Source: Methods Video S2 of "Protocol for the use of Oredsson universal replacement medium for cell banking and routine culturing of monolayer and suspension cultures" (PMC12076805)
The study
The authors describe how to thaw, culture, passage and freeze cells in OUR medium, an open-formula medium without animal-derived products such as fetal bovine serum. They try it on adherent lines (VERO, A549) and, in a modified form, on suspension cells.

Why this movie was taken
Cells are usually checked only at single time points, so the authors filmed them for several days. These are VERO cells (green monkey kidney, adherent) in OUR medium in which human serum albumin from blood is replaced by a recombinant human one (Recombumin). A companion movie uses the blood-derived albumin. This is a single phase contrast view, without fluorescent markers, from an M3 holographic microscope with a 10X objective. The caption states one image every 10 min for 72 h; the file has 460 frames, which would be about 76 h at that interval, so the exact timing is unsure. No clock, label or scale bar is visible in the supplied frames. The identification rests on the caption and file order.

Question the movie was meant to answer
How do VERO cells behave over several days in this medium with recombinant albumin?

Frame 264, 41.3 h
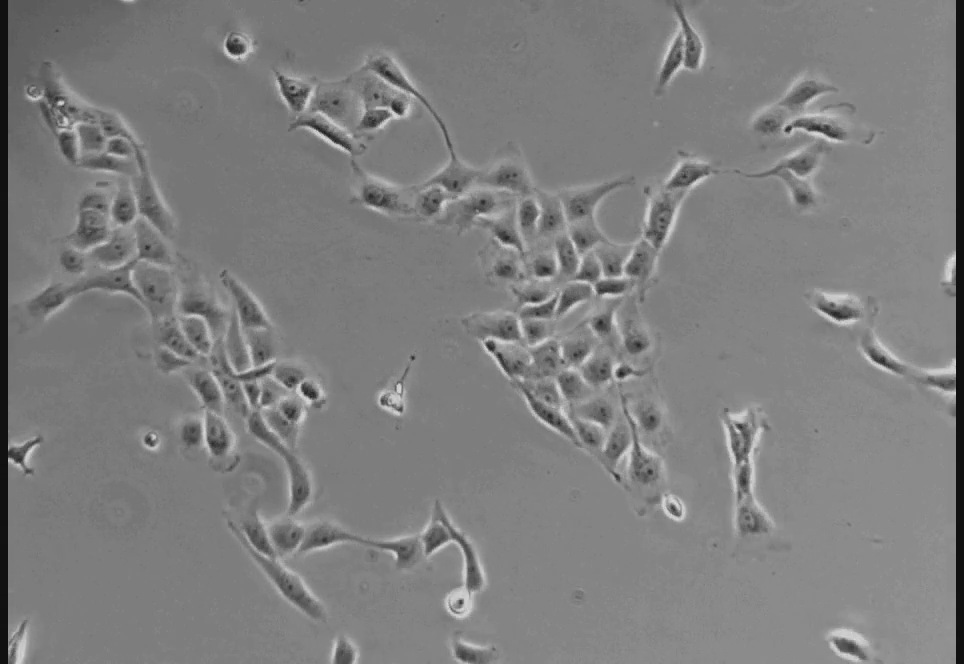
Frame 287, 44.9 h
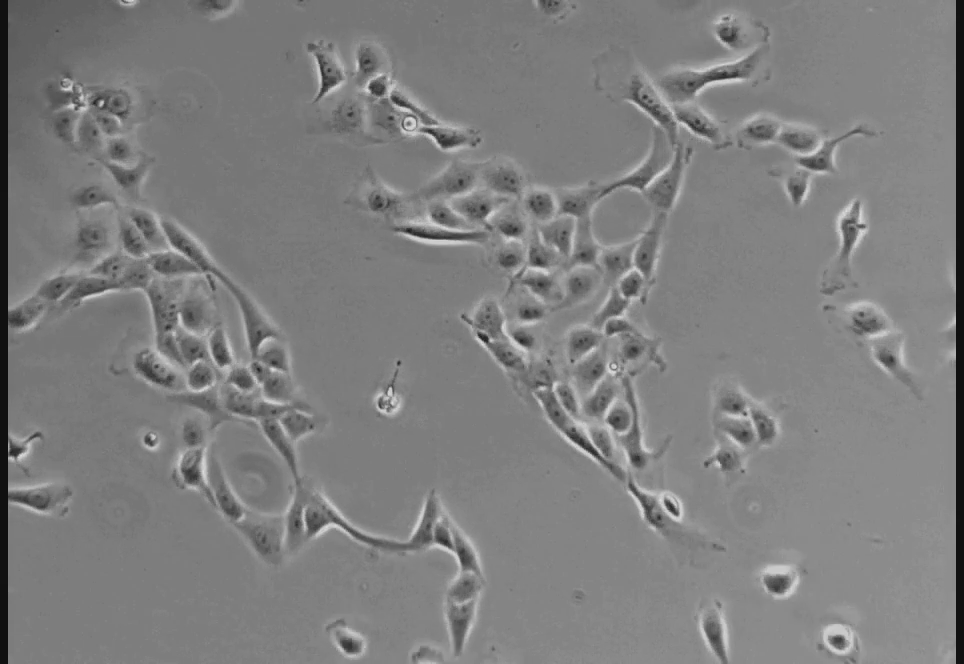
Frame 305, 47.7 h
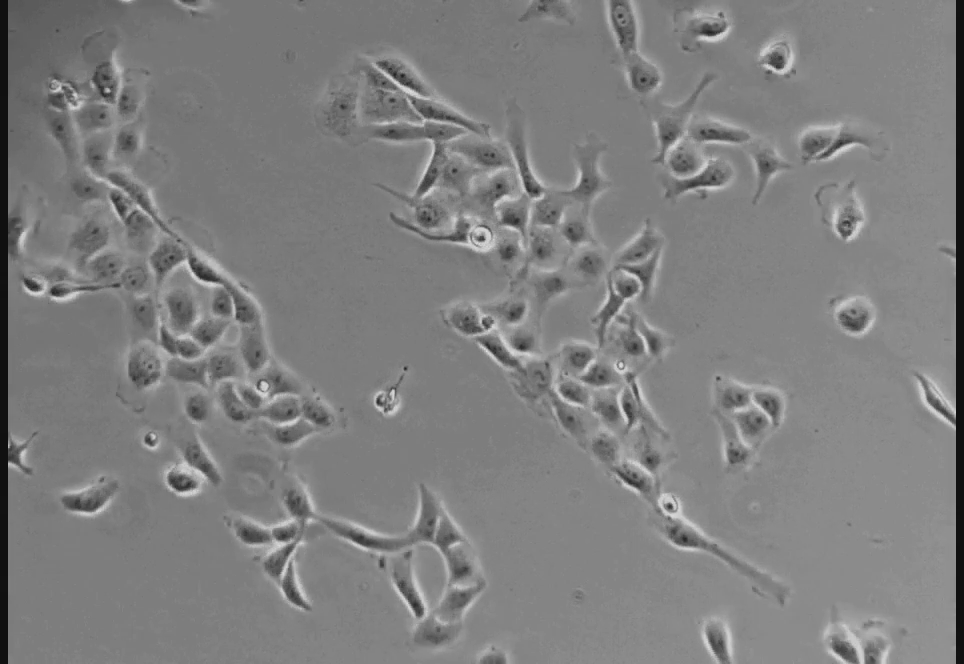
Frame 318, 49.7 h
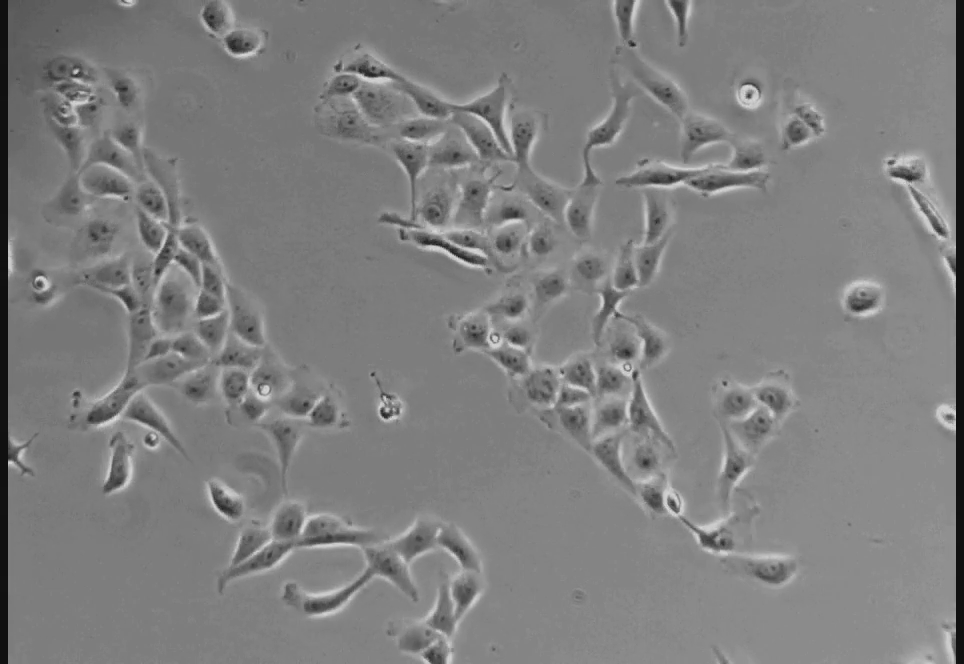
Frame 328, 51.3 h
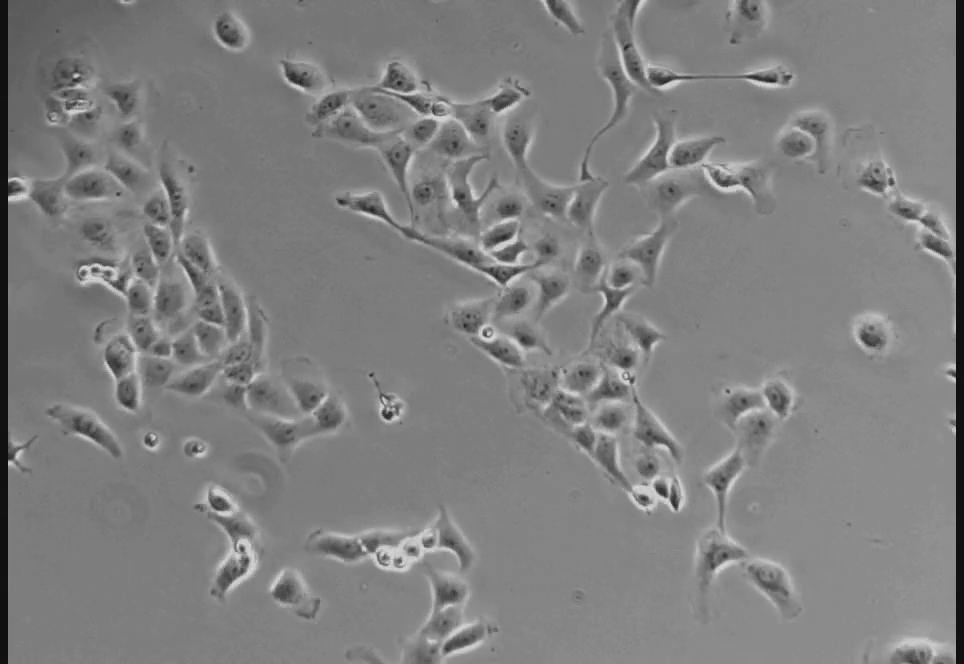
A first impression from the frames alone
Gap fate seems to follow the kind of cell lining it, not gap size. Seen: the right-arm gap is lined by long stretched cells. It goes from open arc (41.3 h) to oval (43.1 h) to larger, nearly circular (44.9-45.2 h), and has ruptured by 47.2 h. The tiny neck gap, lined by thick bright-bordered cells, is enclosed at 57.6-59.6 h and has opened into an arch by 61.3-61.6 h. The gap in the lower island is lined by broad flat cells; it shrinks from 49.7 h, is small and rounded at 55.7 h and is no longer evident by 59.6 h. The left band hole widened until a thin crawling edge entered it. A small gap opened while a larger one closed, so size alone does not predict fate. Inference: stretched, contractile borders act like a dewetting film and open, while lamella-bearing borders crawl shut. Established: protrusion and actin cables both contribute to epithelial gap closure. The notes treat only the left band hole this way.

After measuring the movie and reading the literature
Cell border type not shown to decide gaps
Gaps enclosed by spreading monkey kidney cells either burst open (14 of 20 followed) or filled in (6 of 20), and neither the brightness of the surrounding cell border nor the gap's size clearly foretold which.

The decisive test, blind scoring of border type in many gaps, has not been run; what follows uses border brightness as a proxy and outcomes scored by eye.

VERO cells in this film gather into loose islands whose arms fold and meet, enclosing patches of bare dish. The first reader proposed from four such gaps that fate follows the border: stretched, thick borders tear open, flat crawling ones close.

The gaps are real. The right-arm gap was enclosed at frame 266 and ruptured at 294. The lower-island gap did close, but had first grown about tenfold until frame 312. The neck gap is two holes beside one bright-edged cell: the upper was squeezed shut while the lower grew and broke out. One shared border cell, two fates. The left-band hole widened until frame 448 and was then filled from above, although its lower wall remained a stretched cell.

I tracked gaps through both VERO films and kept 20: 14 opened, 6 closed. Border brightness leaned the way the reader proposed, weakly (AUC 0.74, interval 0.45-0.98; 0.77 over a gap's life, p 0.06). Starting area did about as well (0.68, 0.40-0.90). Without the two worst-segmented gaps, a post hoc choice, the order reversed: 0.62 against 0.80. Brightness did not predict whether a gap grew next (rho 0.15, interval spanning zero). With six closures, neither factor can be established or excluded.

By eye, 3 of the 6 gaps that closed had a stretched wall, although in one of them, the companion gap, the brightness proxy was low, as the rule would have it. A gap bordered mainly by flat cells grew from about 980 to 2690 px² and ruptured.

How gaps end is visible. In the 7 of 14 openings viewed closely, a wall cell or thread let go, retracted or divided; division was seen in one. In 4 of 6 closures neighbours moved in. That a wall gives way at opening is nearly a definition, so this does not show why. Ordinary remodelling of sparse, motile islands is my inference.

The passages and VERO figure of the source paper say nothing about gap fate. The nearest paper opened is a model in which border-aligned cells oppose hole closure and neighbours restore it; curvature-controlled closure and contractile tearing with dewetting are also in print. The proposed rule is not supported; a descriptive case remains.

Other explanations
(a) Border type decides fate (first reader). For: several opened gaps have stretched or thread walls; halo AUC 0.74, or 0.77 over life (p 0.06); the companion gap, stretched by eye, has a low halo and closed. Against: CI 0.45-0.98; 0.62 without N and R; 3 of 6 closures had at least one stretched wall (left band, large left loop, companion), two of them with high halo (17.6, 18.3); a gap bordered mainly by flat cells, though with one small bright-edged wall cell for part of its life, grew 983 to 2690 and opened; the two neck holes share a border cell and had opposite fates. About 15%.

(b) Size decides. For: area AUC 0.68, or 0.80 without N and R; 5 of 5 gaps above 2500 at enclosure opened. Against: CI 0.40-0.90; outcomes mix below that (185 closed, 316 opened, 2186 closed); the lower island gap reached 2678 and still closed. About 10% as the main factor.

(c) Position: gaps with a one-cell bridge at the island edge open. For: opened gaps viewed closely usually have a single-cell wall. Against: closed ones often do too (left band, companion); automatic wall width AUC 0.50, though that measure is poor. Not settled.

(d) Artefact. Against: continuous motion, no repeated frames. Halo hides part of small gaps, so areas are approximate. Under 3% for the gaps themselves.

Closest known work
Nearest: PMC13469578 (opened at passages), a multi-phase field model of spontaneous holes in monolayers, compared with MDCK. Cells aligned tangentially along the hole border oppose closure, and shrinkage needs neighbours to disrupt the alignment; holes may be transient or persistent. Same: border cell alignment and tension matter, and neighbours undo it. Differs: a model of confluent sheets on low friction, against sparse VERO islands here. Left as new: only a descriptive case in VERO cells.

PMC4510701 (opened at passages): gap curvature and size regulate crawling and purse-string closure. Differs: fabricated gaps followed as they close.

PMC10008632 (opened at passages): contractile smooth muscle sheets open holes by brittle fracture, then dewetting. Differs: cell type and density.

PMC12527913 (abstract in search only): edge curvature sets migration mode at natural and patterned gaps.

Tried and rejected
Automatic gap segmentation by local texture gave many false positives on broad flat cells, so tracks were curated by eye. Automatic wall width failed for thin flat walls. Rim darkness as a thickness proxy: AUC 0.52. Neck holes could not be auto-segmented because halos fill them; measured by eye. Gap #921 left out because its enclosure was ambiguous. A549 not scored. Optical thickness is not available in these phase contrast files. Global drift was not measured (registration call failed); debris and ring artefact stay in place in the views.

